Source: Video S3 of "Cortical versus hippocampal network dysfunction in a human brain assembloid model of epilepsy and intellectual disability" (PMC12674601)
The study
The authors grow cortical (Cx) or hippocampal organoids from human iPSCs, fuse them with ganglionic eminence (GE) organoids, and compare network activity between control lines and lines from patients with DEE-13, an epilepsy with intellectual disability caused by gain-of-function variants in the sodium channel gene SCN8A.

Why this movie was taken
It is part of the calcium imaging of cortical assembloids. The label reads Mut P2 Cx+GE: patient 2, p.V1592L, whose seizures are well controlled; the comparison line, Ctrl 2, is unrelated and not shown here. AAV-delivered, synapsin-driven jGCaMP7f (shown in yellow, brighter when calcium rises) reports spontaneous neuronal activity. Two-photon imaging, about day 102-111, acquired at 31 Hz; the stated field is 0.5 × 0.5 mm, but no scale bar is visible. The first and last frames show different fields, so segments appear to be joined; the large captions are the authors' labels. The printed clock runs from 0.000 to 193.224, probably seconds (unit not printed).

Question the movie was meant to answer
What spontaneous calcium activity occurs in this assembloid, and how is activity in different cells related in time?

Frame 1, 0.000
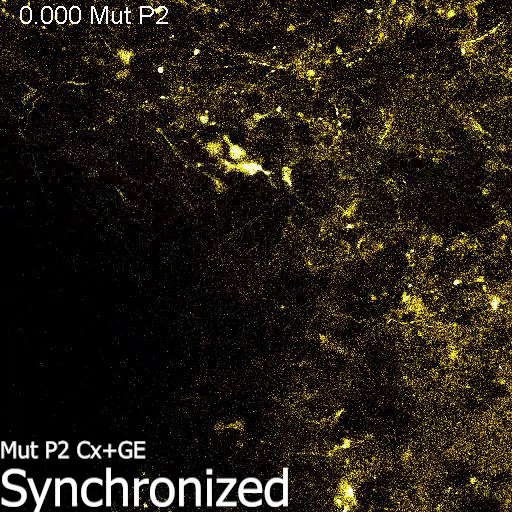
This is a fused human cortical and ganglionic eminence tissue, in which excitatory cortical neurons and GABAergic interneurons of eminence origin can wire into one network. Spikes begin mainly at the axon initial segment, where Nav1.6, the SCN8A channel, helps set threshold and supports repetitive firing. They open voltage-gated calcium channels, and the calcium that enters brightens jGCaMP7f within tens of milliseconds and clears over some hundreds, so the reporter follows bursts better than single spikes. Gain of function in Nav1.6 should make neurons easier to fire; whether that binds them into joint events depends on recurrent excitation and on how inhibition times and limits it. Synapsin labels both neuron classes, so brightness alone cannot tell them apart.

The network looks mostly quiet at this instant. A few neighbouring somata, some with short tapering processes, stand out above a dim mesh of neurites and weakly lit cells, while a large adjoining region shows almost no signal, probably because it has few labelled neurons in the focal plane or lies outside the tissue. The bright cells may be firing, or may simply hold more sensor or a high resting calcium; one frame cannot say. "Synchronized" is the authors' label, and testing it requires seeing separate cells rise together.

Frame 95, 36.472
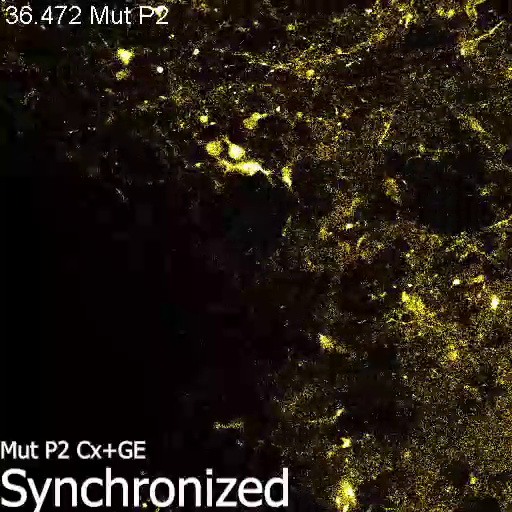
A set of neurites in this assembloid becomes active together early in this stretch, while most neurons stay quiet or act alone. Between clock 14.0 and 15.5 the bundle of long, nearly parallel neurites above the bright cluster, a curved process running from it down beside the cluster, and a small body at that process's end, probably a soma, all brighten. They fade over about 4 to 10 seconds. So tight an onset fits spikes spreading through the branches of one or a few neurons, or shared synaptic drive; with most cell bodies out of focus, the number of cells is unknown. The large clustered somata do not join, but a smaller soma just above them rises about 3 seconds later.

Other neurons keep their own time. An isolated soma deeper in the field, only slightly raised near 14, switches on abruptly at 33.4 and is still declining at 36.5. Another, beside the dark gap in the tissue, rises with it near 34, which could be shared input or coincidence.

The brightest clustered cells stay bright throughout, from high sensor content or sustained calcium, and the two brightest lie near the top of the display range, where a further rise could be hidden. The loss of diffuse speckle after the first frame is probably compression, not falling calcium.

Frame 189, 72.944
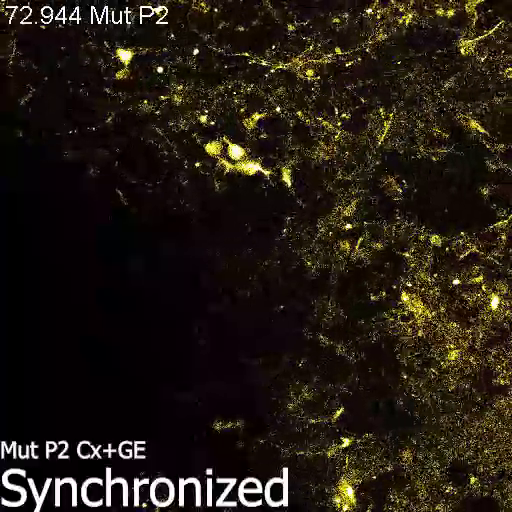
A single neuron fires in repeated bouts here, and a small local group later becomes active in another part of the network. The isolated soma that switched on at 33.4 has recovered by 42.7, then rises again at 43.5 and once more at 48.1 before fading to background near 57. Each rise is complete within about 1.5 seconds and decays over several, as expected for separate bursts of spikes with calcium clearance between them, rather than a steady load of sensor. The soma beside the dark gap that rose with it near 34 does not follow at 43.5 or 48.1, so that earlier overlap looks more like coincidence than fixed coupling.

Between about 56 and 58 several structures around the dark gap, including a soma at its near edge, the soma that rose near 34 and others on the far side, brighten within some 3 seconds of each other and fade by about 62. Shared local input could recruit them, but a coincidence of this size could also arise by chance, and only about 1% of the labelled area takes part. A further soma below the gap then rises largely alone at 63.

The bright cluster barely changes. Staggered activity of this kind fits intrinsic excitability or local input that fails to recruit the wider network, possibly because inhibition limits it.

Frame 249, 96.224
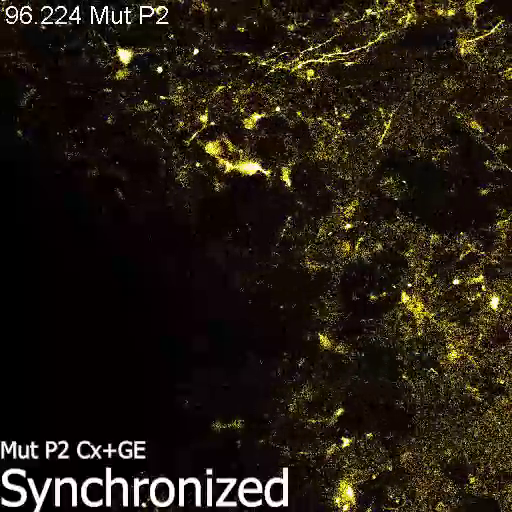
A local group of neurons and neurites now rises together, the strongest joint event in this field. At 79.9 the elongated soma of the cluster, the smaller soma above it and slender processes on either side brighten; by 80.7 the parallel bundle, the curved process and the small body beside the cluster have joined; and by 82.3 a soma at the edge of the dark gap follows. Processes appear within about a second, so calcium filled existing neurites during a burst. More structures rise at once than independent firing would explain, so shared synaptic drive is likely, although branches of one neuron inflate the count. Only about 5% of the labelled area brightens. The cluster rises slightly ahead of the bundle, but a lag under a second cannot fix who drove whom.

The elongated soma stays raised to about 88 and declines by 96, suggesting continued firing or slow clearance. Its round neighbour, steadily bright until then, loses about two thirds of its signal between 80 and 90 and does not recover, while the soma on its other side is unchanged, which argues against a focus shift. A long calcium plateau may have ended, or a damaged cell may have lost sensor; in brain slices, neurons persistently filled with bright GCaMP are often injured and stay out of network activity (PMC11232372).

The isolated soma that burst between 33 and 50 fires again from 90.8. Two seconds later the bundle, curved process and small body rise together once more without the elongated soma, so coupling is recurrent but partial.

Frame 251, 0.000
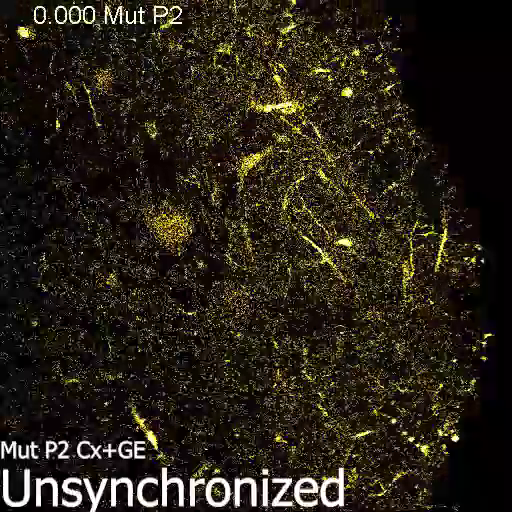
A different set of patient-2 neurons is now in view, so this is a new baseline and not the earlier network losing synchrony: the clock restarts, no cell or neurite matches the previous field, and the authors' label changes to "Unsynchronized". Whether this is another region, assembloid or session is not shown.

Calcium signal here stands out in scattered neurite segments, a few compact somata and one large, diffuse rounded body, probably an out-of-focus soma or a small group of cells. The signal stops along a sharp border, probably the assembloid's margin. No dominant cluster like the earlier one is lit, but a single frame cannot separate firing from high sensor content.

If the label holds, one genotype supports both patterns. The SCN8A variant may raise each neuron's excitability, while joint firing would also depend on local connections, maturity and inhibition. Staggered rises in separate cells would support the label.

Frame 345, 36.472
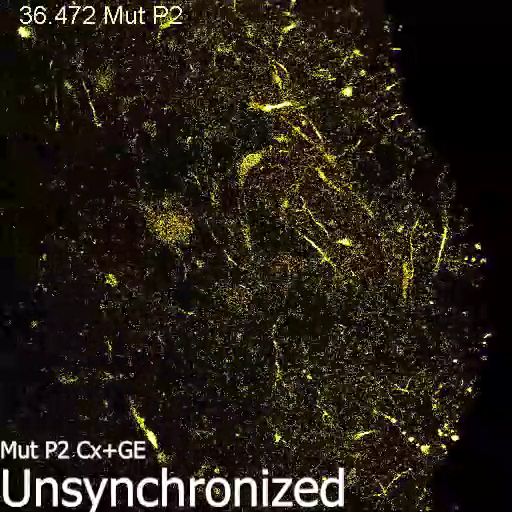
Most labelled neurons in this field hold a fairly steady calcium signal, and the few that change do so at different moments; no population-wide rise occurs. The tapered soma gives a brief burst at 13.2, lasting about 3 seconds, and the short spindle-shaped structure below the long diagonal neurites brightens with it. Near 28 the spindle rises again with only a weak response in the soma. Signal also appears along a faint arch between them, so the spindle may be this neuron's own process, with spikes filling both; two coupled cells are the alternative.

Other activity is separate. A pear-shaped soma nearer the upper neurites is raised from about 13 to 21 and weak by 36.5. A curved neurite below the tapered soma brightens from about 19 to 29. A very small soma near the upper processes flashes alone at 28.7, and the bright bar-shaped structure above the tapered soma goes up and down several times on its own schedule.

This fits local spiking or synaptic input that does not recruit the wider network, and supports the authors' label. Some neurites also come and go as the tissue slowly shifts through focus, so slow changes in thin processes need not all be calcium.

The large diffuse body and several bright somata barely change, favouring high sensor content or sustained calcium over brief bursts.

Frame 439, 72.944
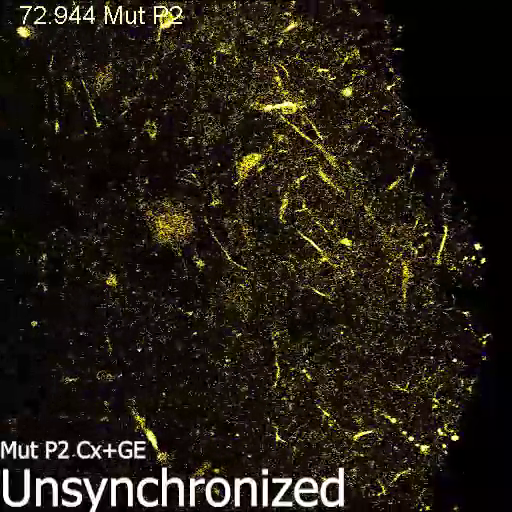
Individual neurons and one small group give clear, brief calcium bursts in this stretch, still without recruiting the field. At 43.5 the large diffuse body, steady until now, brightens sharply together with a short process at its edge, and is back near baseline by 50. Its signal is therefore not just a fixed load of sensor. The pear-shaped soma and a small cell on the body's other side rise within about 2 seconds of it, which could reflect shared local input or chance.

The upper soma among the thin processes, faint until 59, is then bright and pear-like from about 60 to 64 and has faded by 70, alone among its neighbours. A plateau of about 4 seconds points to a train of spikes, since jGCaMP7f itself decays in well under a second after brief activity. The tapered soma and the spindle-shaped structure rise together at 39.6, 47.3 and 69.1, as they did at 13.2, which favours one neuron with its process, or a fixed connection, over chance.

A small elongated structure farther below follows a different course, emerging near 48 and staying bright to 72.9. These separate time courses fit unsynchronized activity. High single-cell excitability, as the variant would predict, need not recruit neighbours if connections are sparse or inhibition is effective, though neither is shown here.

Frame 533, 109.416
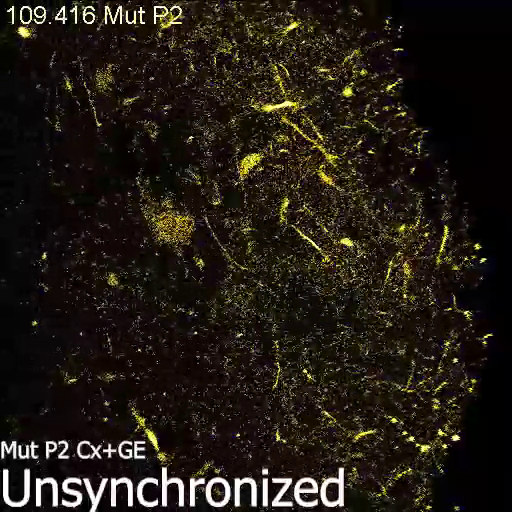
The tapered soma and the spindle-shaped structure burst twice more together inside otherwise uncoordinated activity. Both rise near 85, fall back by about 88 and rise again at 90.8, returning to their earlier level by about 94. These are two short bouts with recovery between them, not one prolonged rise. This pair has now brightened together several times, while the neighbouring neurites do not follow, so focus movement or coincidence is an unlikely cause; one neuron with its own process, or a strong fixed connection, explains it better.

Other neurons follow their own courses. A compact soma farther along the diagonal neurites is raised from about 80 to 89, peaking near 84.6. A very small soma near the upper processes flashes at 83 and again at 97, and a small cell beside the diffuse body stays raised from about 87 to 102. The pear-shaped soma brightens briefly near 95.

The large diffuse body and most other labelled structures do not join, so this is not a network burst and "Unsynchronized" still fits. Repeated short bouts suit neurons that are easily excited, though Nav1.6 gain of function cannot be credited without the control.

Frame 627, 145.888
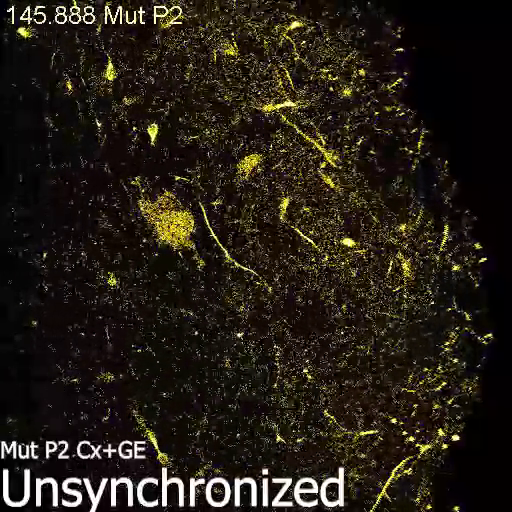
Several neurons become active within a few seconds of each other late in this stretch, the densest and most nearly joint activity of this segment. A soma toward the margin and its process brighten first and alone, from about 130, and are declining by 136. Between about 138 and 142 the pear-shaped soma, the tapered soma with its spindle-shaped partner, the compact soma by the diagonal neurites, the upper soma last bright near 61 and a lobe on the edge of the diffuse body all rise. The tapered soma fades within 3 seconds, while the others stay bright for 6 seconds or more. The main diffuse body joins only at 145, after its lobe, so the two are separate cells or compartments.

Spreading or shared excitation could recruit such a group, and the number of near-simultaneous onsets is only marginally more than chance would give. Most labelled structures stay steady, so the network is still not bursting as one.

A long process near the lower margin appears from about 134 to 136, and the curved neurite beside the diffuse body strengthens from 137. Both then hold steady instead of decaying, as brief bursts do. Slow tissue movement may have brought them into focus, or their calcium may be sustained.

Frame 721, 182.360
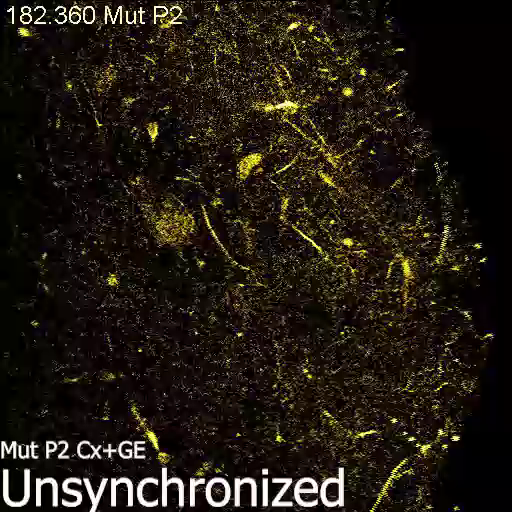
The cluster of activity between 138 and 146 does not grow into a network event; the neurons recover and return separately. The main diffuse body is back near baseline by about 150, within 4 seconds of its peak, so its calcium cleared after a brief bout. A very small soma above the pear-shaped one flashes at 147.4. The pear-shaped soma fades by 157 and partly recovers by 176. At 152 it shows a bright rim around a darker centre, as expected if the sensor is kept out of the nucleus.

The upper soma, bright at 61 and again from 140 to 149, fires once more from about 159 to 167, and the very small soma follows at 164.5. They overlapped in the earlier bout too, so loose coupling is possible, though two cases prove little. The diffuse body does not join this time. The tapered soma and its spindle-shaped partner rise together at 164.5, 167.6 and 179.3. From about 177 the soma toward the margin and its process brighten while most others hold.

The curved neurite stays bright throughout, whatever the somata do, so its signal says little about coupling. Intrinsic firing or local input that fails to spread could explain the pattern.

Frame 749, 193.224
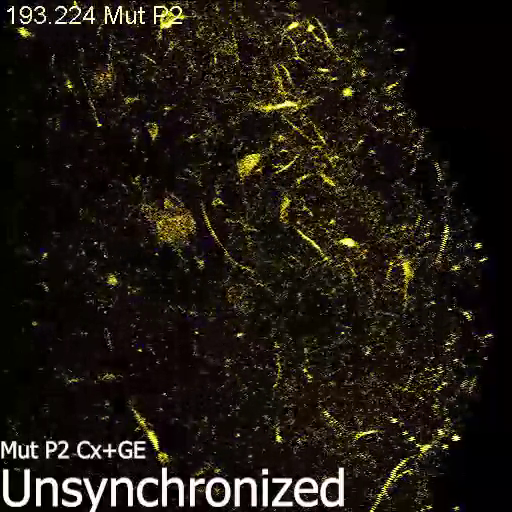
The recording ends with neurons still taking turns. The upper soma brightens from about 182, peaks near 185 and has faded by 188. The soma toward the margin, with its process, is strongest from about 184 to 188 and then dims. The pear-shaped soma holds until 187.8 and is weak by 190, just as a compact soma between the diagonal neurites and the margin brightens and stays bright to 193. This order of rises and falls looks like separate bouts of spiking followed by calcium clearance, not one shared burst. The upper soma's rise draws no matching rise from the diffuse body or, this time, from the very small soma that followed it at 164.5, so any link between those two is inconstant.

Across the movie, this patient's assembloid shows a recurring, local joint rise in one field, near 15, 80 and 93, and mostly independent activity in the other, apart from a loose group near 140 and a tapered soma that repeatedly brightens with its probable process. The variant's effect on excitability alone probably does not set synchrony, and local wiring and inhibition matter too. Testing that needs traces from identified cells in many fields, and the control.

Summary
In this patient-derived assembloid, spikes and synaptic input open calcium channels, and jGCaMP7f reports the calcium. Whether one cell's burst recruits others depends on excitatory wiring and inhibition, neither shown directly.

In the first field ("Synchronized"), a neurite bundle, a curved process and a small body beside the bright cluster rose together three times, near 15, 80 and 93. Near 80 the cluster's elongated soma, a smaller soma and their processes rose too. An isolated soma fired in separate bouts at 33, 43.5, 48 and 91, and a loose group around the dark gap was active near 57.

In the second field ("Unsynchronized", clock restarted), neurons mostly took turns. The upper soma fired near 60, 140, 160 and 184. The diffuse body gave brief bursts at 44 and 146. The tapered soma repeatedly brightened with a spindle-shaped structure. Activity was densest from 138 to 146, when several somata rose within a few seconds. Some cells stayed bright throughout, from high sensor content or sustained calcium.

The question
The movie answers this largely at the local level. This assembloid produces spontaneous calcium rises in single somata, in neurites and in small groups. In the first field, more structures rise together near 80 and 93 than independent timing would give, and the same neurites recur, so the "Synchronized" label holds locally. But only about 5% of the labelled area brightened near 80, and branches of one neuron inflate the count. In the second field active structures are on average uncorrelated, which supports "Unsynchronized". Its exceptions are the loose group near 140, only marginally above chance, and the tapered soma with its partner, probably one neuron and its process. No population-wide burst occurs in either field. Moments under a second apart were compared, so joint bursts of a second or more would have shown, but firing order within a second is unresolved. The study's movie of patient 1 carries the same pair of labels, and its "Synchronized" field has stronger, more regular joint rises. Without this patient's own control, nothing here can be credited to the SCN8A variant.

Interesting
1. The neurite bundle rises with the elongated soma at 80 but without it near 15 and 93. Near 80 the cluster brightened slightly before the bundle, so the bundle probably did not start that event; both may share an input. Confidence is low to moderate. Tracing the neurites in volume and stimulating each while imaging faster would test this.

2. As the elongated soma burst near 80, its steadily bright round neighbour began to lose about two thirds of its signal over 10 seconds and did not recover before the field ended at 96. The soma on its other side was unchanged, so a focus shift is unlikely. A calcium plateau may have ended, or an injured cell may have lost its sensor. Confidence is high in the loss and low on the cause. A calcium-insensitive marker and a dead-cell dye would separate these.

3. The diffuse body is roughly 45 to 50 µm across if the stated field is right, large for one neuron, and it does not act as one unit: the main part rises alone at 44, while a lobe rises at 141, before the main part at 145. It is probably two or more cells, partly out of focus. Confidence is moderate. A z-stack and nuclear stain would settle it.

